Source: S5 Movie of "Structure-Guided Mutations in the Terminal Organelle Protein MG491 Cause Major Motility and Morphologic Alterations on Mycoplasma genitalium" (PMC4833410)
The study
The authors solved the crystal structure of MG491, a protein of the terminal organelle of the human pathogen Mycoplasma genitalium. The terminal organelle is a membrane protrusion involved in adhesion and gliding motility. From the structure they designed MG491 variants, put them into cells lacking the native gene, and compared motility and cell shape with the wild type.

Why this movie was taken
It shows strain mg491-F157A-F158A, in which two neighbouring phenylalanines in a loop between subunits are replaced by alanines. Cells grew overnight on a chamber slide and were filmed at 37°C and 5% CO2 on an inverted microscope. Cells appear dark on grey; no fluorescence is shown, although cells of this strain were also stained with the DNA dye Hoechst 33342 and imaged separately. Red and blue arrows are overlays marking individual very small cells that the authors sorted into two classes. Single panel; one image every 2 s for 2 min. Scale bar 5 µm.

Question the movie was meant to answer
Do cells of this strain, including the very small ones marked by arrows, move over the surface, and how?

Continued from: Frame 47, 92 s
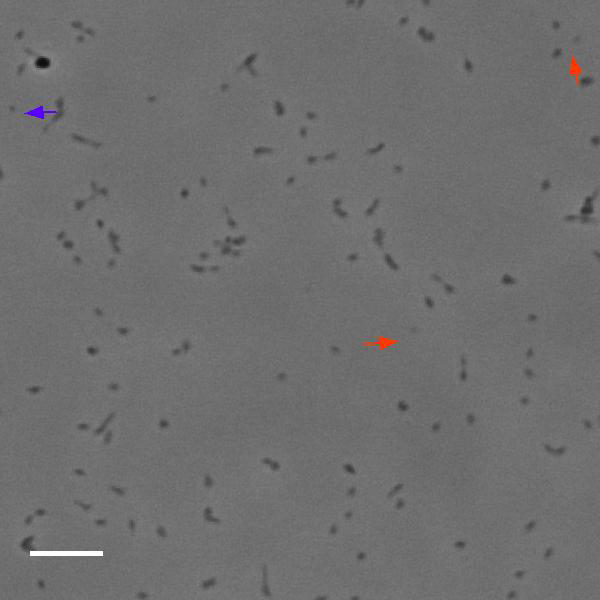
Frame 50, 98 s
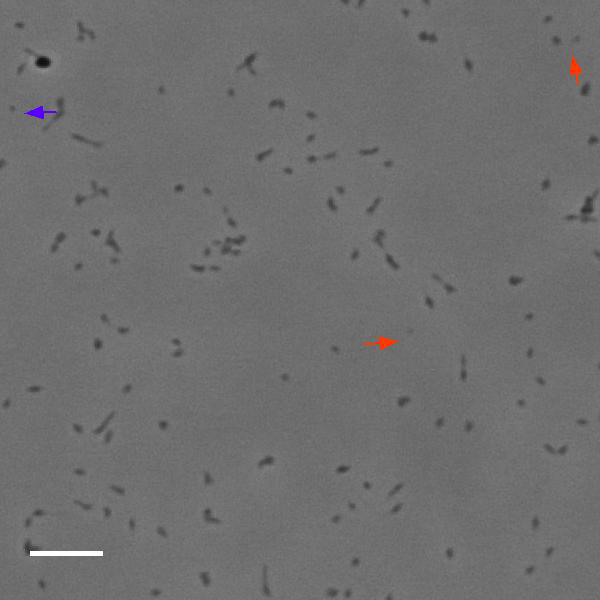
F157A-F158A cells keep gliding, and this interval shows most clearly that touching cells can turn as a unit. A two-cell body built earlier by contact swings the same way in every frame, about 50° in 6 s, while its centre moves only 0.5 µm. A second two-lobed body turns the opposite way, lying level at 94 s and steeply tilted by 98 s, roughly 90° in all. Opposite senses rule out flow; a motor pulling off-centre on each body would probably produce this, though one gripped end acting as a pivot also fits.

Other contacts open. A bent body resolves into two cells about 1.1 µm apart, and a shallow V into two about 1 µm apart; another pair compacts at 94 s, then reopens along a new axis with parts 0.8 µm apart, which fits cells overlapping and rearranging better than division. Singles still cover about 0.9-1.1 µm.

Long filaments and large clusters hold. The uppermost arrowed body stays put as a full-sized neighbour advances 0.8 µm. The central one shifts about 0.25 µm, now heading back on its second loop, and the third does not move.

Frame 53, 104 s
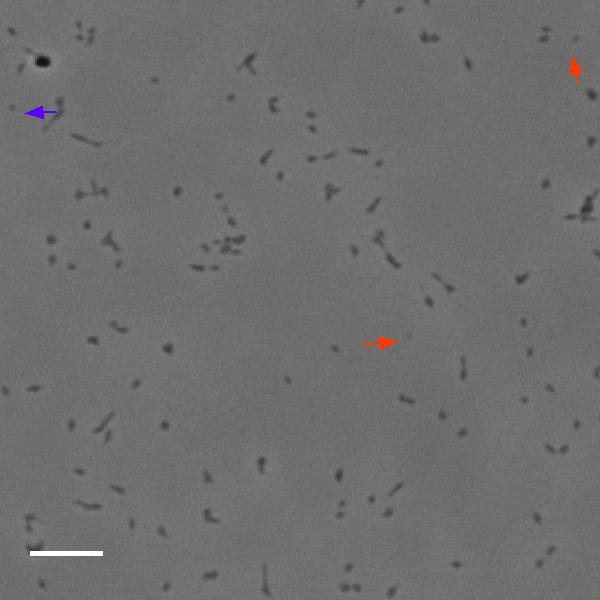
F157A-F158A cells keep gliding, and assembly by contact again makes a filament-like form. The circling short cell glides against the end of its stationary rod, about 1.2 µm long, for the fourth time, and by 104 s the two read as one body nearly 2 µm long. Meetings near 30, 54, 78 and 104 s match a cell following the same circle every 24-26 s. Some elongated shapes in this strain may therefore be cells aligned end to end, though others could still be undivided.

Contacts form elsewhere too: two cells close steadily from about 1.5 µm into one bent body, and a pair 0.8 µm apart compacts while shifting about 0.6 µm together. The opposite occurs nearby, as a two-part rod resolves by 100 s into cells that end about 1.3 µm apart, by division or by parting. One branched cluster opens into about four bodies, probably as individual members pull outward.

Long filaments and the largest clusters hold. The uppermost arrowed body hardly moves while two full-sized neighbours travel 0.7-0.9 µm and converge. The central one shifts about 0.3 µm along its loop, and the third does not move.

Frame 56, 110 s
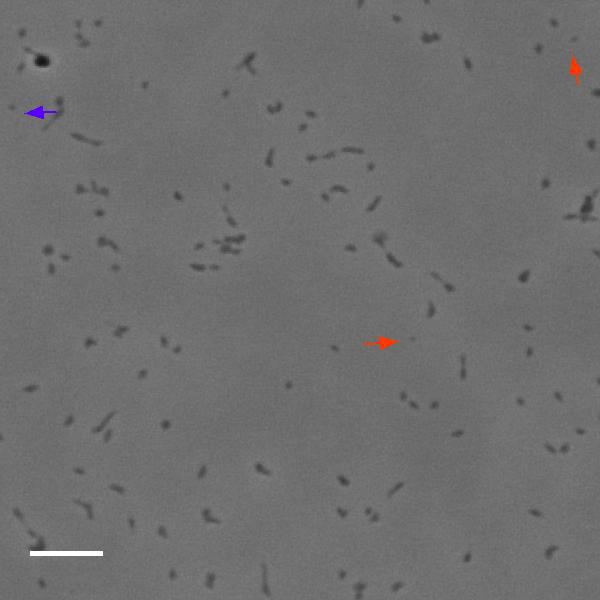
F157A-F158A cells keep gliding, and a contact hinge now mimics a bending filament. The 2 µm body that formed at 104 s folds into a hook by 110 s: the rod holds its place while the short cell attached to its end swings round. The bend therefore lies between two cells, as on this cell's earlier visits. A separate rod advances about 0.4 µm along its axis toward a short chain.

One compact body elongates at 106 s, bends at 108 s and resolves into two cells about 1 µm apart; these are the cells that met before 104 s, so parting fits. A branched cluster releases one member, and a Y-shaped one loses its upper arm and becomes an arch. Beside a dark compact body, a cell draws away from its partner from 106 s, leaving a thin strand between them. Two pairs close into compact bodies, and a single cell glides steadily about 1.2 µm, near 0.2 µm/s.

Close to the uppermost arrowed body, two full-sized cells part from about 0.7 to 2 µm, while it resumes its creep by only 0.1 µm. The central body moves about 0.3 µm along its loop and the third not at all.

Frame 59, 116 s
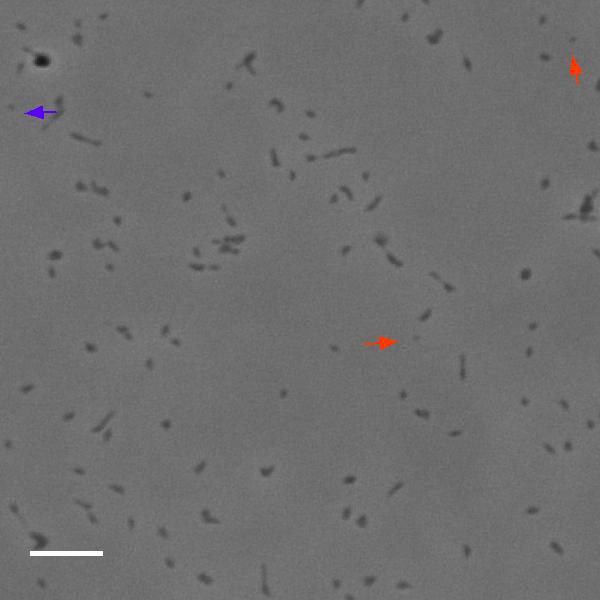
F157A-F158A cells keep gliding near the end of the 2 min, and joining by contact predominates. A single ovoid shows the drive clearly: it advances in similar steps each frame and bends its path, covering about 1.3 µm net at 0.2 µm/s or slightly more, as expected if its leading end steers.

Two pairs about 1.3-1.4 µm apart each close into one body. A free rod that has been gliding toward a short chain advances about 0.5 µm more onto its nearest member, and the two now read as one filament over 2 µm long. This supports contact as one source of filament-like shapes, beside possible incomplete division. A two-part body turns by roughly 90° with little travel, while a bent body opens into parts about 1.1 µm apart. The cell drawing away from the dark compact body now trails a thin strand about 1.5 µm long, as if a membrane tether were being stretched.

Two cells near the uppermost arrowed body each move about 0.75 µm while it creeps 0.1 µm along its earlier heading. The central one shifts about 0.25 µm along its loop and the third not at all. Ordinary cells glide fast; two of the three tiny bodies move too, far more slowly.

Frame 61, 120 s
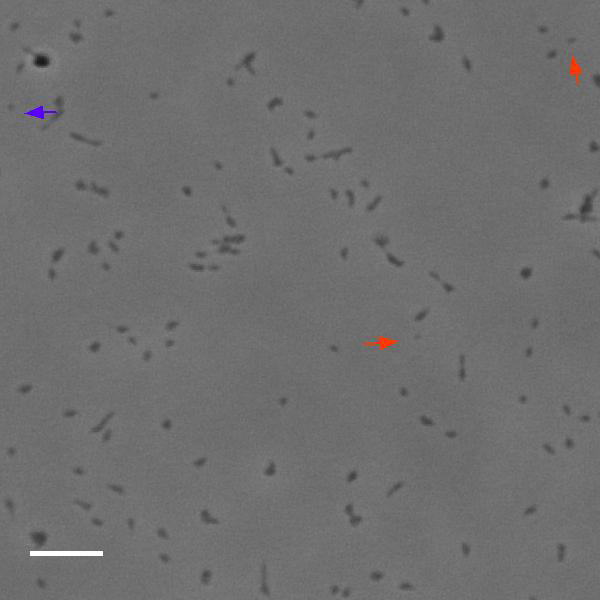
F157A-F158A cells are still gliding as the movie ends. The clearest single covers about 1 µm in 4 s, near 0.25 µm/s, toward a loosely paired group whose members draw apart. Elsewhere, one two-part body opens into cells about 1 µm apart, while two others close from about 1.2 to 0.9 µm. An arched body swings by about 60-70° in two steps with little travel, again suggesting pivoting.

The strand beside the dark compact body gives way. The cell that had been pulling it out shifts about 0.3 µm farther; its extension shortens to a stub and the compact body rounds up. A stretched tether between the two probably broke or retracted, though the end of division would look similar.

A full-sized cell moves about 0.5 µm toward the uppermost arrowed body, which shifts only 0.1 µm, as does the central one; the third stays put. Over 2 min, ordinary-sized mutants clearly glide, many in circles. The uppermost tiny body has nevertheless crept about 1.5 µm in one general direction and the central one has traced more than two small loops in a constant sense, whereas the third has stayed fixed. The first two are probably weakly motile.

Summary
*M. genitalium* cells grip the surface with terminal-organelle adhesins, and in the usual model the organelle pulls the body forward. MG491 probably helps couple the two: cells lacking it can lose organelles that glide off alone [PMC4923136]. F157A-F158A cells keep gliding throughout, typically near 0.1 µm/s and at best 0.2-0.25 µm/s, and many run in closed circles about 0.9 µm across, often in 24-44 s. Circling keeps cells near home and makes the same partners meet and part: one short cell meets the end of a stationary rod near 30, 54, 78 and 104 s, each time reading as a filament, then a bent body, then two cells. Cells also touch, rotate and part at 20-26 s, build an X-shaped cluster by 44 s and turn as a two-cell unit at 92-98 s. Separations therefore need not be divisions. Most long filaments and large clusters stay anchored, though a free rod glides and joins a chain by 116 s.

The arrowed bodies differ. Two move slowly, one along a creeping path and one in small loops; the third does not move.

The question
The movie answers most of this. Ordinary-sized cells clearly glide, independently and often in circles. Among the tiny bodies, the uppermost red-arrowed one creeps about 1.5 µm in one general direction, mainly over 0-26, 50-74 and 104-120 s, at about 0.013 µm/s. The central red-arrowed body moves about 0.04 µm/s around a loop under 1 µm across, more than two turns in a constant sense with one turn per 50-60 s. Fixed cells share a wobble of only 0.2 µm, and the central body moves against or without a passing cell, so drift and pushing do not explain this; slow self-propulsion is likely, in the loop much like that of full-sized cells. The blue-arrowed body stays fixed. The two classes may therefore be moving and non-moving bodies, but DNA content and detachment from a parent cell are not shown.

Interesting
1. The looping tiny body circles like a whole cell but at under half the usual speed. If it is a detached organelle, motor and steering would both be intact without a cell body; detached organelles are known to keep moving [PMC2759538]. Confidence in the loop is high, in its identity low. A fluorescent organelle protein plus Hoechst in the same movie would decide.

2. Mutant circles are as wide as in the study's wild-type movie (radius about 0.46 µm in both), but slower, about 0.10 against 0.12 µm/s, and fewer cells move. They also lean one way: about 30 of 41 circling mutants turn counterclockwise in this view, whereas wild type is even, 51 to 52. Loss of another organelle protein, MG217, is known to change gliding direction [PMC4923136], so organelle shape or mounting may be altered. This is one field per strain; more fields, with the organelle labelled, would test it.

3. Touching cells can turn together or form filament-like bodies, so shape counts could overestimate failed division. I am fairly sure contact contributes, but not how much. One thin strand drawn out over 106-116 s and gone by 120 s suggests some cells are truly tethered. Membrane dye plus Hoechst, or electron microscopy after live imaging, could separate touching cells from undivided ones.

